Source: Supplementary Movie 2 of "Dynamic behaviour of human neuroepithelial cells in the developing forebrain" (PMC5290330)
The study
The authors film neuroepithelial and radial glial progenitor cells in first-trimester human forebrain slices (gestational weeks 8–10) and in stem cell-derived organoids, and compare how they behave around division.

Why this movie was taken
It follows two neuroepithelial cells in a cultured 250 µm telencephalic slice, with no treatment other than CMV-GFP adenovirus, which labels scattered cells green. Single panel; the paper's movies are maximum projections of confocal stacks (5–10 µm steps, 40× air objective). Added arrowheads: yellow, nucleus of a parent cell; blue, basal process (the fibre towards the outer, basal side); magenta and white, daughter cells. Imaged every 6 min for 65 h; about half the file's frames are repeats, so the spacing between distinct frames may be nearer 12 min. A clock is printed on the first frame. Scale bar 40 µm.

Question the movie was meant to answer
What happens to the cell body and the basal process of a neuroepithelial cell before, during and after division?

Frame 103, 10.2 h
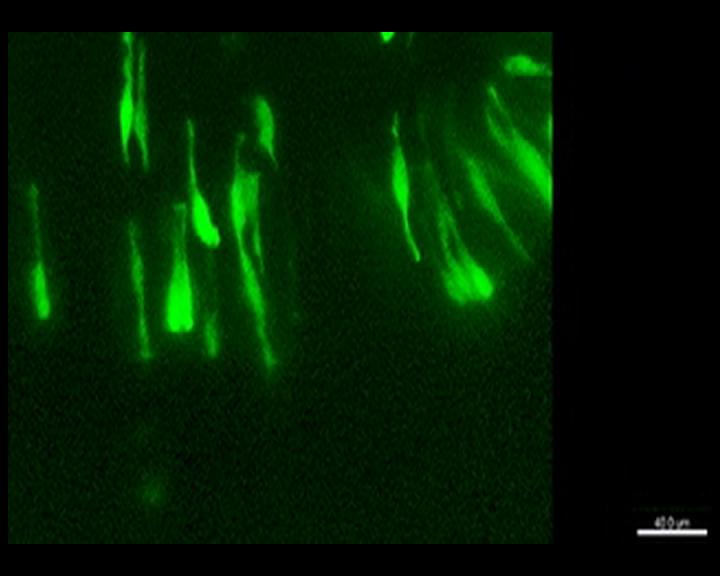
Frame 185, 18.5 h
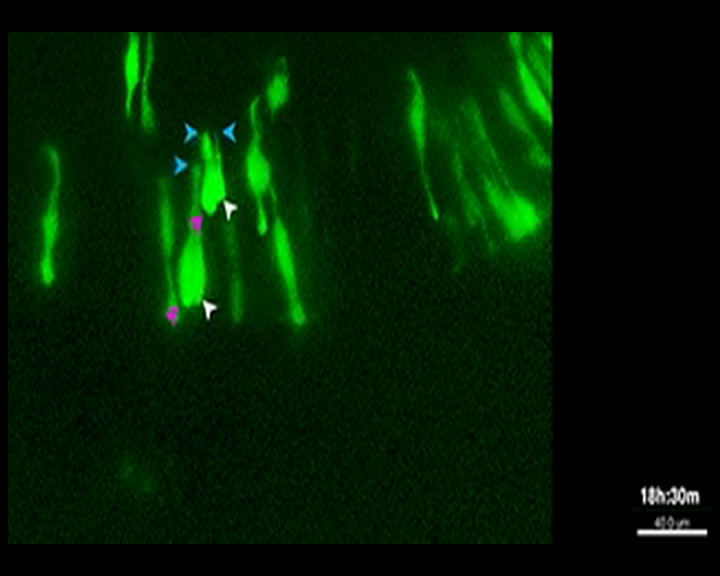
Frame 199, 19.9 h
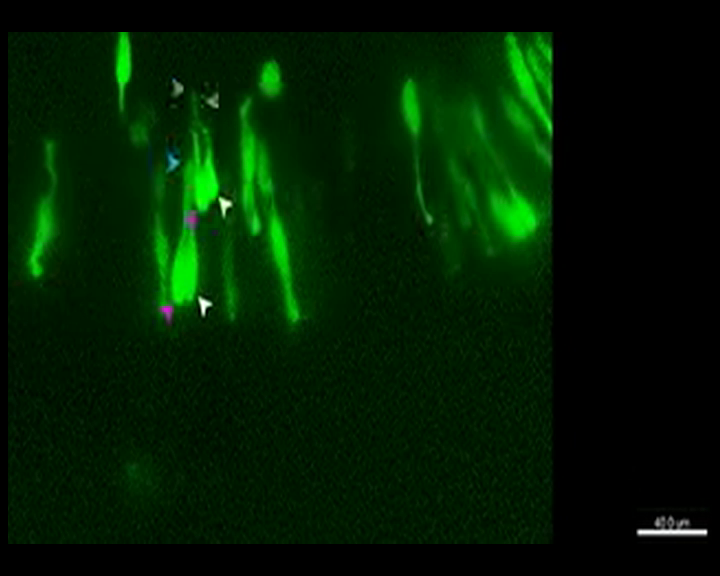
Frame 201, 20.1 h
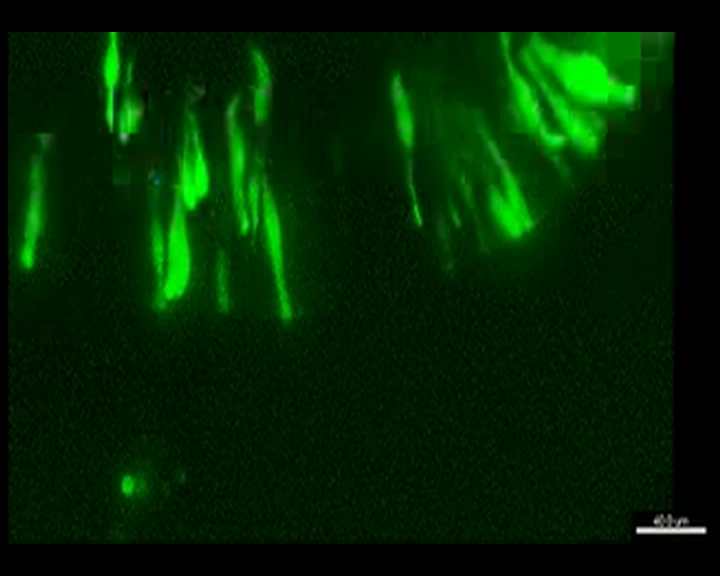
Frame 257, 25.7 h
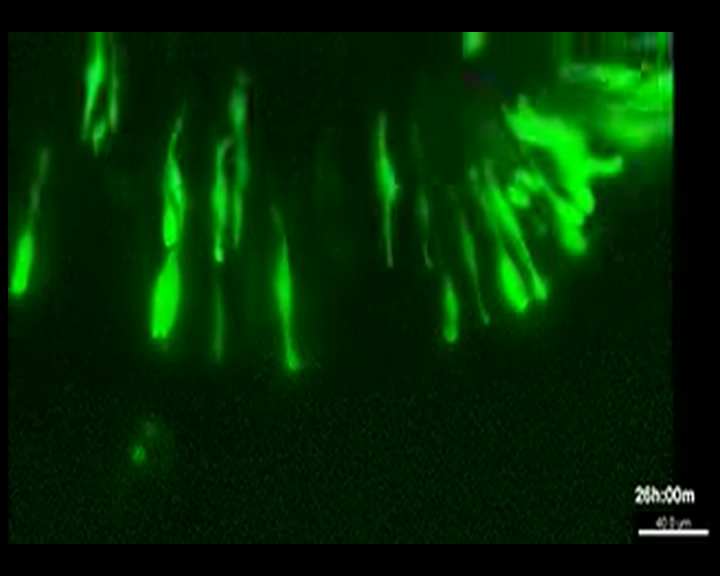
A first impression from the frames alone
Apical feet move steadily and unevenly apart while the first clone stays bundled. On the contact sheets, the distance between these two apical ends rises almost steadily. It is roughly 50-55 µm at 10 h, 70 at 24 h, 100 at 36 h, 110 at 44.5 h, 125 at 54 h and 140 at 63 h. Over 24-63 h the first lineage's distance to a foot farther around the bend grows much less in proportion, from about 167 to 215 µm. The first lineage's own descendants stay in one narrow bundle. The notes treat cells one by one and never describe this. The apical sheet may be expanding locally through insertion of unlabelled daughters, apical-area growth or tissue bending, rather than each labelled clone spreading out. A cut slice that is flattening or rotating out of plane could give some of the same spreading.

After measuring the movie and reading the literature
Cell feet drift apart; local growth unproven
In one flattened movie of a human embryonic brain slice, two labelled cell feet on the inner surface move more than twice as far apart while neighbouring gaps change little or shrink; a sliding or tilting of layers at different depths explains this at least as well as patchy tissue growth, and the flattened movie cannot decide.

The test that would decide this, three-dimensional positions of the feet, cannot be run: only maximum projections exist here. The claim rests on one movie and one pair of feet.

The neuroepithelium is a sheet of tall cells whose apical feet line the ventricle. The first reader saw the foot of the first marked lineage (A) and that of an unmarked progenitor (B) drift apart, and proposed uneven local expansion of the sheet.

The drift is there. A-B rises from 54 µm at 10 h to 118 µm at 48.5 h, nominally 138 µm at 63 h. It is flat before 10 h once an 8% scale change is corrected. All 4 re-positionings leave it continuous. After about 50 h B fades and overlaps another cell, so the last values are unsafe. Of 3 adjacent intervals, from 24 to 63 h one expands strongly (A-B x1.88), one weakly (L-A x1.20) and one shrinks (B-C x0.88); the whole span grows x1.25. The clone does not simply stay bundled: the authors' arrowheads place descendants about 25 µm from the main foot, and Fig. 2a,e shows them spread.

Two feet higher in the image behave differently. E keeps its distance from A (135 to 123 µm) while B closes on it from 84 to 10 µm, and the second marked lineage shifts about 23 µm past the first. On a single line this would need about 8-fold compression between B and E, which is implausible in growing tissue. The order of the feet is kept, however, so it is not excluded, and E has a 9 µm step at one re-positioning. The left surface tilts from under 10° to over 30°, and A and B lose signal late while L and C hold. I favour layers at different depths sliding or tilting, about 55%; the depth difference itself is inferred.

Some measurements go against this. Pure rotation would need a 127 µm depth gap. Faint feet between A and B separate from both, as distributed growth predicts. A-B growth lies between the x1.46 (isotropic) and x2.1 (one-axis) expected from a 36 h cycle. Local growth therefore stays possible, about 30%. Separation of fibres at mid-height (two frames) speaks against apical area alone.

The parts of the paper I read, with Figs 2 and 3 and the supplement text, do not report foot spacing. The other two movies could not test it. Regional anisotropic growth of forebrain neuroepithelium is known in chick (PMC12830808), and stage-dependent clone dispersal in mouse (PMC10344780). Little is left as new.

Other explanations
1. Local tissue growth by unlabelled proliferation (about 30%).
- For: symmetric proliferative divisions, cycle 36±7 h. Over 39 h isotropic in-plane growth predicts x1.46 and growth along one axis x2.1; A-B reaches x1.88. Intermediate feet m and W separate from their neighbours.
- Against: B-C shrinks, A-E does not grow, and L-C reaches only x1.25.
- Untested: cell counts, blocked divisions.

2. Apical-area enlargement (about 5%).
- Against: A and B fibres also separate at mid-height, about 105 to 230 px (two frames, hand-read).
- Untested: no junction marker.

3. Cell swap or display artefact (about 10%).
- Against: continuity at 4 of 4 re-positionings.
- For: ambiguous identity of B after about 50 h; scale change at 3.6 h.

4. Uniform flattening of the slice, as sole cause (under 5%).
- Against: it should stretch all intervals alike; they run from x0.88 to x1.88.

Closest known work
Nearest: PMC12830808 (opened, passages): chick forebrain dye maps and a 4D growth model show modular anisotropic growth, with neighbours moving apart and more isometric dorsal telencephalon. Same: uneven regional growth of forebrain neuroepithelium. Differs: chick, in vivo, tissue scale. Left as new: only a live, cell-scale, human-slice example, and that is unproven here.

PMC6918779 (opened, passages): neural tube apical-surface model and clone shapes; anisotropic growth from differentiation rate and mechanics. Differs: spinal cord, fixed clones, simulation.

PMC10344780 (opened, passages): mouse spinal cord clones disperse about 10 µm when labelled at E8.5 and about 3 µm at E9.5-10.5. Same: cohesive versus dispersing clones. Differs: species, region, apical-face view.

PMC8054913 (opened, passages): human neuroepithelium expands tangentially with wide apical surfaces in organoids. Differs: no foot-to-foot tracking in the passages read.

PMC6957215 (abstract only): interkinetic movements promote apical expansion in simulations.

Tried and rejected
- Lower-edge kymograph merges neighbouring feet.
- Frame-difference test: no identical frames among those kept; flagged cuts at 37, 103 and 425.
- First scale-bar detectors looked in the wrong rows; redone in a check. The µm values printed in a check use 40/68 and are about 3% high; checks use 40/70.
- Gradient focus index was contaminated by arrowheads and codec noise; peak signal used instead, which also depends on expression and cell shape.
- Whole-field flow too coarse for the A-B interval.
- Searches on slice flattening and on clone cohesion in slices found no direct equivalent.
- Dropped from my first draft: that stretching of one apical line is impossible. The order of feet is kept, so it is only implausible.

